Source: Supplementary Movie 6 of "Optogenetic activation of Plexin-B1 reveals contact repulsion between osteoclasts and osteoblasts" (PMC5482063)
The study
The authors culture mouse bone cells together and film how bone-forming cells move and change shape near bone-resorbing osteoclasts. They test the part played by Plexin-B1, a receptor on osteoblasts whose ligand, Semaphorin 4D, is made by osteoclasts.

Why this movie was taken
It is part of the loss-of-function test. The osteoblast-like cells are MC3T3-E1 mouse cells in which Plexin-B1 was knocked out with CRISPR/Cas9 (two clones were filmed; this is probably clone KO1). Osteoclasts, which are large cells with several nuclei, were grown from mouse bone marrow macrophages in one chamber of a culture insert and the MC3T3-E1 cells were seeded in the next; the insert was then lifted, leaving a gap. Single phase-contrast view, 10x objective, no fluorescent marker. The clock, read as h:min:s, runs from 0 to 2 h over 61 frames, so about 2 min apart. A scale bar is drawn; its length is not given for the movie. The frames do not label which cells are which.

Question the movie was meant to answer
How do cells lacking Plexin-B1 behave, in shape and movement, around osteoclasts?

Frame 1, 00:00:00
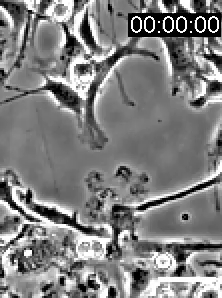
Two bone cell types face each other here across ground left open by the lifted insert. In bone, osteoclasts dissolve matrix and osteoblasts rebuild it, so the builders must be kept apart from sites still being resorbed. Osteoclasts make Semaphorin 4D, which binds Plexin-B1 on osteoblasts; in other work this receptor activates RhoA through PDZ-domain RhoGEFs, raising actomyosin contractility, and also acts on R-Ras and integrin adhesion [PMC6018527]. The MC3T3-E1 cells here lack Plexin-B1 but should keep their basic machinery for crawling, so the test is whether they still retract or turn away when they meet an osteoclast.

At time zero the two fronts are largely separate. The slender, branched and spindle-shaped cells at the upper edge are probably the knockout cells. A curved one extends a long arm into the gap, ending in a thin, spread tip that looks like a lamellipodium. Its compact neighbour trails fine processes back along the edge and sends a faint strand into the same tip, so two cells probably share the arm. A rounded, phase-bright cell sits just behind them. The granular, vesicle-rich cells opposite are probably osteoclasts and their macrophage precursors, but I cannot count nuclei well enough to be sure. A cluster of ruffles, perhaps the folded rim of one thin sheet, borders that side, and a slender process ends at its base. The arm has not reached them, and a single frame cannot show whether it is advancing.

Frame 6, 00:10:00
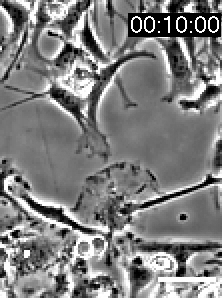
The cell on the presumed osteoclast side pushes a broad lamella into the gap, while the knockout arm advances to meet it. The ruffles belong to one very thin sheet. For about 8 minutes they fold and shift with little net gain, then within 2 minutes the sheet flattens into a wide fan with a continuous, arched front. Actin polymerisation, probably driven by Rac and Arp2/3, can lift a poorly anchored edge into ruffles; firmer adhesion may have let this one spread flat. Fast ruffling suits an osteoclast or macrophage-lineage cell, but does not prove identity.

The arm's tip moves forward more slowly and steadily, and widens into a forked lamellipodium as the compact cell's strand darkens into a process overlapping the curved cell's, so knockout cells can still protrude, and two of them do so here over the same ground. Most of the space between arm and sheet has closed, but a narrow strip remains. Without clear contact, the repulsion test has not begun, though shed Semaphorin 4D could already be present.

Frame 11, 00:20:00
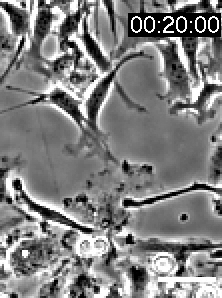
The knockout arm now meets the sheet and does not pull back. Its leading tip reaches the ruffled edge by about 12 to 14 minutes, then stays there, narrowing into a fine process that gains a little more ground by 20 minutes, while a side branch keeps spreading. The two knockout cells' processes cross where the branches part, so I cannot assign each branch to one cell. This is what loss of Plexin-B1 would predict: if the sheet carries Semaphorin 4D, no receptor relays it to RhoA-driven contraction. One brief touch is weak evidence, though. The sheet's owner is unproven, phase contrast cannot separate touching from overlapping, and retraction could come later. A neighbouring knockout process also lengthens across open ground, so protrusion is not confined to the contact.

The sheet's flat fan lasted barely 2 minutes before breaking into folds. That weakens my suggestion of firmer adhesion; probably protrusion repeatedly outruns anchorage. These cycles began around first contact but resemble earlier ruffling, so contact need not have caused them. The slender process that ended at the sheet's base starts to draw back at about 18 minutes.

Behind the arm, the rounded, phase-bright cell flattens from about 12 minutes into a granular, ruffling cell. It may be respreading, or a macrophage-type cell lying among the knockout cells.

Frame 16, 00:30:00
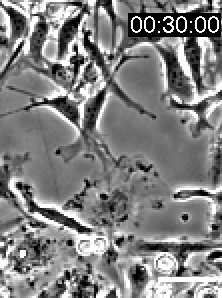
The knockout arm keeps its contact for another 10 minutes without withdrawing. Its leading branches stay against the ruffled sheet, and by 30 minutes a faint process seems to run over or under the sheet's margin, while its side branch spreads into a small fan in open ground. Sustained contact with continued protrusion fits lost Plexin-B1 signalling better than a brief touch did, but without wild-type cells it cannot show that the receptor is the cause.

The process I saw lengthening nearby belongs to another knockout cell, which crosses the curved arm cell: it elongates and thickens as the cell body probably flows into it.

A slender process of unknown identity on the sheet's far flank does retract, steadily and by nearly a scale-bar length in these 10 minutes, as its tip turns blunt. Its end had overlapped or touched the base of the sheet until about 18 minutes, so contact-induced withdrawal is a real possibility. Its taut, unspread form also suits a trailing tail pulled in by myosin II once its adhesions release. The sheet spreads toward the vacated ground, still breaking into ruffles, and from about 22 minutes a rounded granular mass shows in its centre, probably its own cell body.

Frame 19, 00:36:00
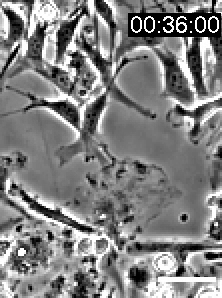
The slender process of unknown identity finishes pulling into its cell body within about 4 minutes, and the ruffling sheet extends into the freed ground as a broad, arched fan with faint radial lines, probably actin ribs or folds. The sheet follows close behind the tip at 32 minutes without clearly touching it. The process had, however, ended on the sheet's base before it began to withdraw, so contact repulsion and tail release both remain possible.

The knockout arm keeps its base of contact, and its side branch stays spread in open ground. The faint process over or under the sheet is visible until 34 minutes but not traceable at 36: its tip may have pulled back locally, or the shifting folds may hide it. Either way the cells as a whole do not retreat.

The crossing knockout cell's tip stalls, but its process broadens at the base as it pales. The cell body is probably still flowing in and flattening there while the tip waits for new adhesions. Contact is thus not the only thing that stops a tip from advancing here.

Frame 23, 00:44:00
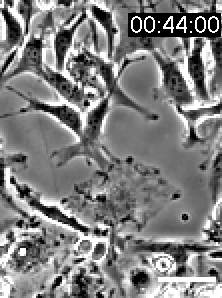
The ruffling sheet redistributes its protrusions while the knockout arm holds its ground beside it. The arched fan reached its farthest point by about 38 minutes, then folds and its front breaks into a ragged, ruffle-studded edge; the opposite flank, crumpled at 38, spreads toward the spindle-shaped cell by 44. The sheet's granular centre, crossed by folds at 38 to 42, clears again, with ruffling concentrated at the rim. This is probably local competition between actin-driven edges, with no net advance.

The arm's leading branches have stayed at the sheet's margin for about half an hour, and its side branch divides into two prongs in open ground. Protrusion and contact still coexist, as expected without Plexin-B1, though there is no wild-type comparison here.

Farther along the knockout front, another cell loses a looped, ruffled protrusion while its neighbouring branch spreads a small foot into the gap. It has no visible contact with the sheet, so local retraction alone cannot be read as repulsion. The crossing cell's tip remains stalled, although its process keeps widening at the base.

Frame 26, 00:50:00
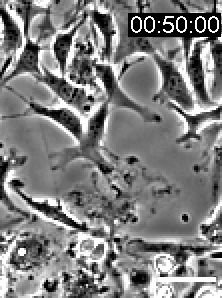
The curved knockout cell moves its body forward into the base of the arm, which broadens into a continuous lamella beside the sheet. Its leading branch broadens between 44 and 48 minutes, and by 50 fine lines run on from it among the sheet's folds. Cell contents moving toward a contact that is still held is the opposite of RhoA-driven collapse. A dense clump lies at the branch's end at 50 minutes; phase contrast cannot tell whether it and the lines belong to the arm or are ruffles of the sheet, nor which lies on top.

The sheet loses ground for the moment. The flank that had spread toward the spindle-shaped cell crumples by 46 minutes; the far lobe briefly holds a thin, pointed edge, then pales and breaks into folds by 50. Its earlier collapses away from the arm suggest its own ruffling cycle rather than repulsion.

The crossing knockout cell's process goes on thickening although its tip barely advances, as its body moves up behind it. Farther along, a knockout branch widens its foot in open ground.

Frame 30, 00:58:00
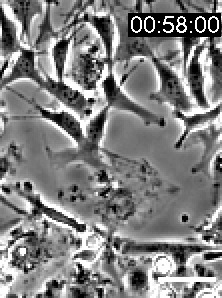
The ruffling sheet keeps its own cell body in place and moves only its edges, while the knockout arm holds its ground. The rounded granular mass in its centre, partly covered by ruffles at 50 and 52 minutes, shows clearly again from 54; it is probably vesicle-rich cytoplasm around the nucleus or nuclei, which I cannot resolve. The flank near the spindle-shaped cell thins to scattered ruffles as the opposite lobe holds a pointed edge in the gap, so the sheet shifts its protrusion rather than simply yielding.

The arm's leading branch pales and seems shorter, leaving the dense clump beyond it, so that clump was probably a ruffle of the sheet. A fine straight process still runs from the arm along the sheet's edge: local retraction is possible, but not collapse.

The crossing knockout cell's body moves toward its process and its rear narrows, supporting body flow. Farther along, a branch's foot folds into a blunt rod without visible sheet contact, while a neighbouring process extends into the gap.

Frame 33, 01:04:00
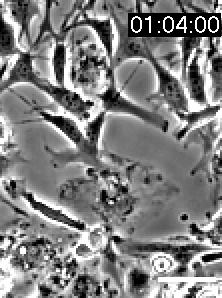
The ruffling sheet re-extends the flank it had just lost: between 58 and 60 minutes the scattered ruffles near the spindle-shaped cell become a continuous lamella, which holds to 62 and is curling along its margin by 64. The opposite lobe keeps its pointed edge, so one edge need not grow at another's expense; each probably cycles locally. Vesicle-like granules and dark folds gather beside the knockout arm, and the rounded mass becomes less distinct. The spindle-shaped cell narrows at its far end without moving away from the returning flank.

The arm stays against the sheet. Its base narrows and the fine process beyond it shows only in fragments, but its side branch remains spread. The compact cell's lower rear process shortens as its body edges forward, suggesting tail release rather than retreat. The curved cell's old rear tail has drawn out into a straight thread behind it, probably a retraction fibre left as its body moved toward the sheet.

The crossing knockout cell's body and blunt tip advance. The neighbouring blunt rod shortens before this tip reaches it and away from the sheet, so neither contact explains it.

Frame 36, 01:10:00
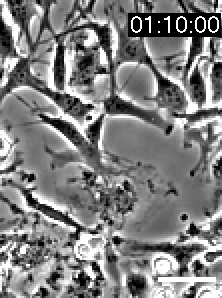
The knockout arm renews its advance along the ruffling sheet: the compact cell's body slides forward into it, so by 70 minutes its tip is broader and longer, and fine processes run on beside the sheet's margin. Prolonged contact still has not produced collapse, and a second knockout cell is now moving into it.

The sheet keeps cycling. Its flank reaches close to the spindle-shaped cell with a ruffled rim at 68 minutes, then smooths and pales by 70, through flattening or withdrawal. The opposite lobe loses its pointed edge to isolated folds. The spindle-shaped cell stays beside the flank and reshapes its ends, with no retreat.

Farther along, the crossing knockout cell creeps toward the blunt rod, which thins and then swings back between 68 and 70 minutes, opening a gap. So abrupt a shift suggests its last adhesion released under tension. Contact between the two knockout cells could have triggered it, but the rod was already shortening. Either way, contractility appears to survive without Plexin-B1.

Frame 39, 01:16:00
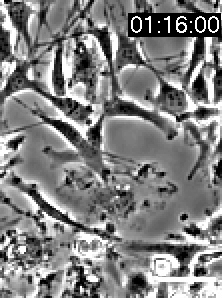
The ruffling sheet concentrates its ruffles beside the knockout arm while the link to the cells behind becomes hard to see. A dark stalk joins the sheet to them at 72 minutes, shortens to a knob by 74 and cannot be followed across at 76, where the spindle-shaped cell's thin end runs past the same place toward its elongated neighbour. The stalk may be thinned under tension or simply obscured; two frames cannot show that the sheet has let go. The thin end may be a fast extension or an existing process uncovered.

The compact knockout cell's broad tip narrows to a point embedded among the folds, and the arm's side branch loses one prong and becomes a knobbed rod. This is local retraction near the ruffles, so contact-induced withdrawal is possible, but the arm keeps its place and fine straight processes persist. The crossing knockout cell's tip still creeps forward. Even without Plexin-B1, local retraction occurs, without whole-cell retreat.

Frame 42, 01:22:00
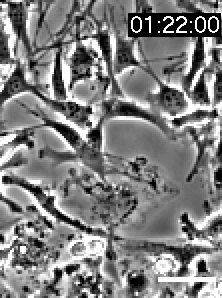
The sheet keeps its link to the cells behind: a dark stalk is visible at 78 minutes and clearly joins the granular centre at 82.

The spindle-shaped cell, of unknown identity, shortens and thickens between 76 and 80 minutes, drawing in its thin end from beside the stalk while a ruffle or bleb swells on its gap-facing side. By 82 it is long and slender again, reaching farther at its opposite end. So quick a reversal suggests a myosin-driven contraction with some adhesions retained, though its thin end may only have been obscured. Sheet contact is a possible trigger, unproven.

The knockout arm stays pointed into the sheet's edge with fine processes alongside, and its side branch persists despite renewed ruffling nearby. Behind it, a phase-bright cell with a dark, knobbed front, of unknown identity, advances beneath the compact cell's lower rear thread. The crossing knockout cell's blunt tip flattens into a thin edge toward its neighbour, so protrusion continues without Plexin-B1.

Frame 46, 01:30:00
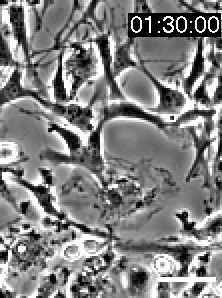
The compact knockout cell loses one rear attachment where another cell meets it, while its front stays beside the sheet. The phase-bright cell that had been advancing along its lower rear thread reaches the thread by about 84 minutes; at 86 the join is thick and beaded, and by 88 it has parted. The knockout cell recoils to a blunt stub and the bright cell draws back and rounds up. Both sides let go within 2 minutes, so this could be a contact-induced retraction, or a taut tail pulled off its adhesions. The bright cell may be of the macrophage lineage, but is unlabelled. A second, upper set of rear threads survives, and the arm's pointed tip and spread side branch persist, so the cell does not retreat from the sheet.

The sheet's granules gather around the arm's tip, with bright vesicle-like spots there from 86 minutes, while its opposite flank smooths. Cytoplasm is probably moving toward the contact; overlap prevents separating the cells.

The spindle-shaped cell thickens and raises a knob-ended side branch from 86 minutes, near the sheet's flank, so proximity does not prevent protrusion. The crossing knockout cell's process now appears to meet its neighbour's tapered end, with neither visibly recoiling.

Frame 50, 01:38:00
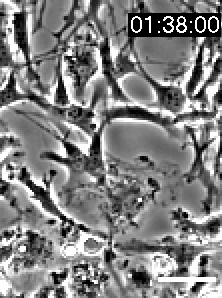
The compact knockout cell moves forward beside the sheet without leaving it. The blunt stub at its rear merges into the upper rear threads by 92 to 94 minutes, and its contents move along them toward the cell body, so the cell still trails an attached tail as it advances. From 94 minutes the arm's base appears to fan out toward the sheet's near flank. This would be new protrusion right at the contact, although the sheet could instead be sliding beneath it. The arm's pointed tip meanwhile becomes shorter or hidden, so local withdrawal is possible.

The sheet runs another quick cycle: its opposite flank arches outward by 92 minutes, breaks into dark ruffles by 94, and leaves scattered clumps by 98. Its attachments probably still fail to hold the new edge.

The spindle-shaped cell draws in its far end to a blunt tip by 94 minutes, and its side branch thins into short prongs. Myosin-driven shortening would fit. Because the far end lies away from the sheet, sheet contact does not readily explain its withdrawal.

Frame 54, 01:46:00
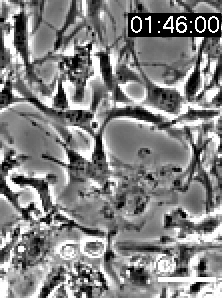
The spindle-shaped cell keeps rebuilding its ends beside the sheet, then bends sharply. Its far end and side branch swell into knobs by 100 minutes, smooth into one flattened end at 102, and return as knobs at 104, so the withdrawal I described at 98 minutes was temporary. By 106 its body kinks as a neighbouring process with a ruffled end becomes prominent against its rear-facing side. Contact, or uneven myosin tension between remaining adhesions, could explain the bend. Its tail stays anchored.

The knockout arm's base keeps its fan while ruffles form, break up and fade next to it, which favours stable spreading at the contact over the sheet merely sliding beneath. Its side branch thins to a rod without detaching.

The sheet's ruffles also approach the knockout branch farther along, which sends a slender process alongside them. Behind the front, knockout cells narrow the oval opening between them, so spreading continues without Plexin-B1.

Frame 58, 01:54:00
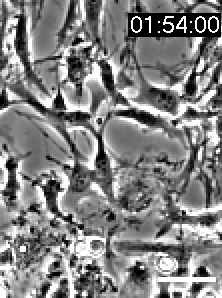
The knockout arm keeps a long pointed branch against the sheet after some 100 minutes of contact. The curved cell's branch, partly hidden by ruffles at 106 minutes, is plain again from 108 and at 114 lies as a long point against the sheet's granular centre, while the side branch persists until then as a thin rod. Behind it the two knockout cell bodies continue to close on the sheet. Ruffle-rich contact is still not causing collapse, though the missing wild-type comparison keeps this from proving a role for Plexin-B1.

The sheet pushes a looped ruffle into open ground by 110 minutes and loses it to isolated clumps by 112, consistent with poorly anchored protrusion. Its rounded granular centre shifts a little toward the open ground. On its far flank another cell of unknown identity extends a forked process to the sheet's margin by 114 minutes, from the side where the slender process had withdrawn earlier, so neighbours can also approach the sheet again.

The spindle-shaped cell unbends by 110 minutes as the neighbouring process draws away, so the kink was temporary. By 114 it has shortened into a knobbed body with thin threads at its far end and tail. The speed suggests myosin-driven recoil along retained adhesions, but its identity and trigger remain unknown.

Behind the front, knockout cells nearly close their oval opening, so they still spread over one another's ground.

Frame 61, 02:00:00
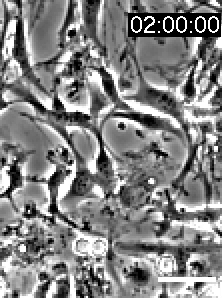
The two knockout cells keep their place beside the ruffling sheet to the end, although the long point seen at 114 minutes shortens or is hidden among folds from about 118. Their broad base stays spread, so any withdrawal is local. Over the whole movie both cell bodies have moved about 1.3 to 1.5 scale-bar lengths toward the sheet, while their rear tails thinned.

The sheet's rounded granular mass gains a clearer outline, while dark ruffles reappear in the gap and a thin margin extends around them by 120 minutes. The cell thus still protrudes from a cytoplasm-rich centre that has itself moved little.

The spindle-shaped cell re-elongates, its knobbed body slimming while its tail holds and a thread bridges to its neighbour. Its shortening was reversible contraction, not retreat. Farther along, a knockout process darkens and thickens toward the sheet's far ruffles, probably as cytoplasm enters it.

Over two hours, these probable Plexin-B1-deficient cells contract and lose processes locally but show no sustained whole-cell repulsion from the sheet. That fits lost Semaphorin 4D sensing, but only wild-type cells filmed alike could attribute it to the receptor.

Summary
Osteoclasts dissolve bone and osteoblasts rebuild it. In other work, osteoclast Semaphorin 4D acts through osteoblast Plexin-B1 and RhoA to drive contraction and dispersal. Here, probable Plexin-B1-knockout cells approach a thin, ruffling sheet from the presumed osteoclast side. Two neighbouring knockout cells share an arm that reaches the sheet at about 12–14 minutes and stays beside or overlapping it, while a side branch spreads in open ground. From about 18 to 36 minutes a slender process of unknown identity withdraws from the sheet's base, by tail release or contact repulsion. The sheet repeatedly spreads and crumples within minutes, probably because actin-driven protrusion outruns adhesion, while its granular centre, visible from about 22 minutes, moves little. Another knockout cell's tip stalls while its process broadens, then creeps on and appears to join its neighbour by 90 minutes. Knockout processes sometimes retract locally, so contractility seems to survive. Throughout the movie the two knockout cell bodies move toward the sheet, by about 1.3 to 1.5 scale-bar lengths, so the knockout front ends closer to its presumed osteoclast-side partner.

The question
Partly. The probable knockout cells stay elongated and branched, keep protruding, and show no sustained repulsion from the presumed osteoclast-lineage sheet. Contact or overlap is established by 20 minutes and persists at 36, 64, 90 and 120 minutes, and both cell bodies advance toward the sheet. Local withdrawals, such as the side branch losing a prong at 76 minutes and the arm's point fading after 118, do not become whole-cell retreat. One rear process does recoil at 86–88 minutes where a phase-bright cell of unknown identity had just met it. The overall behaviour fits lost Semaphorin 4D sensing, and in companion Movie 7, probably the second clone, two neighbouring cells likewise move up against a ruffling cell within an hour. However, cell identities are unlabelled, a granular ruffling cell also lies among the knockout cells, phase contrast cannot separate touching from overlap, essentially one encounter is followed closely, and no wild-type cells are shown here, so this movie alone cannot attribute the behaviour to Plexin-B1.

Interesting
The sheet spreads and collapses within minutes with little net advance (10, 36, 64 and 90 minutes). It may be weakly anchored, or sampling its surroundings. I am confident of the cycling, not of the cause or cell type. Label actin, paxillin and nuclei, stain for TRAP afterwards, and vary the substrate's adhesiveness.

The compact knockout cell's rear thread and an incoming phase-bright cell part within 2 minutes of a thick, beaded join (86–88 minutes), and both draw back, while the same cell's front tolerates the sheet. Either a taut tail tore free, or some contact retraction survives without Plexin-B1. The parting is clear; the cause and the partner's identity are not. The spindle-shaped cell beside the sheet also shortens and re-elongates several times after 76 minutes without losing its position. Label each population, image myosin and calcium, and inhibit ROCK.

Knockout cells meet and join without visible recoil (90 minutes), and nearly close an opening behind their front by 114. Contact repulsion among osteoblasts might also be weakened, although ordinary MC3T3-E1 cells may behave this way. My confidence is low. Compare collisions in wild-type, knockout and Plexin-B1-rescued cultures without osteoclasts, scoring recoil, overlap and cadherin junctions.

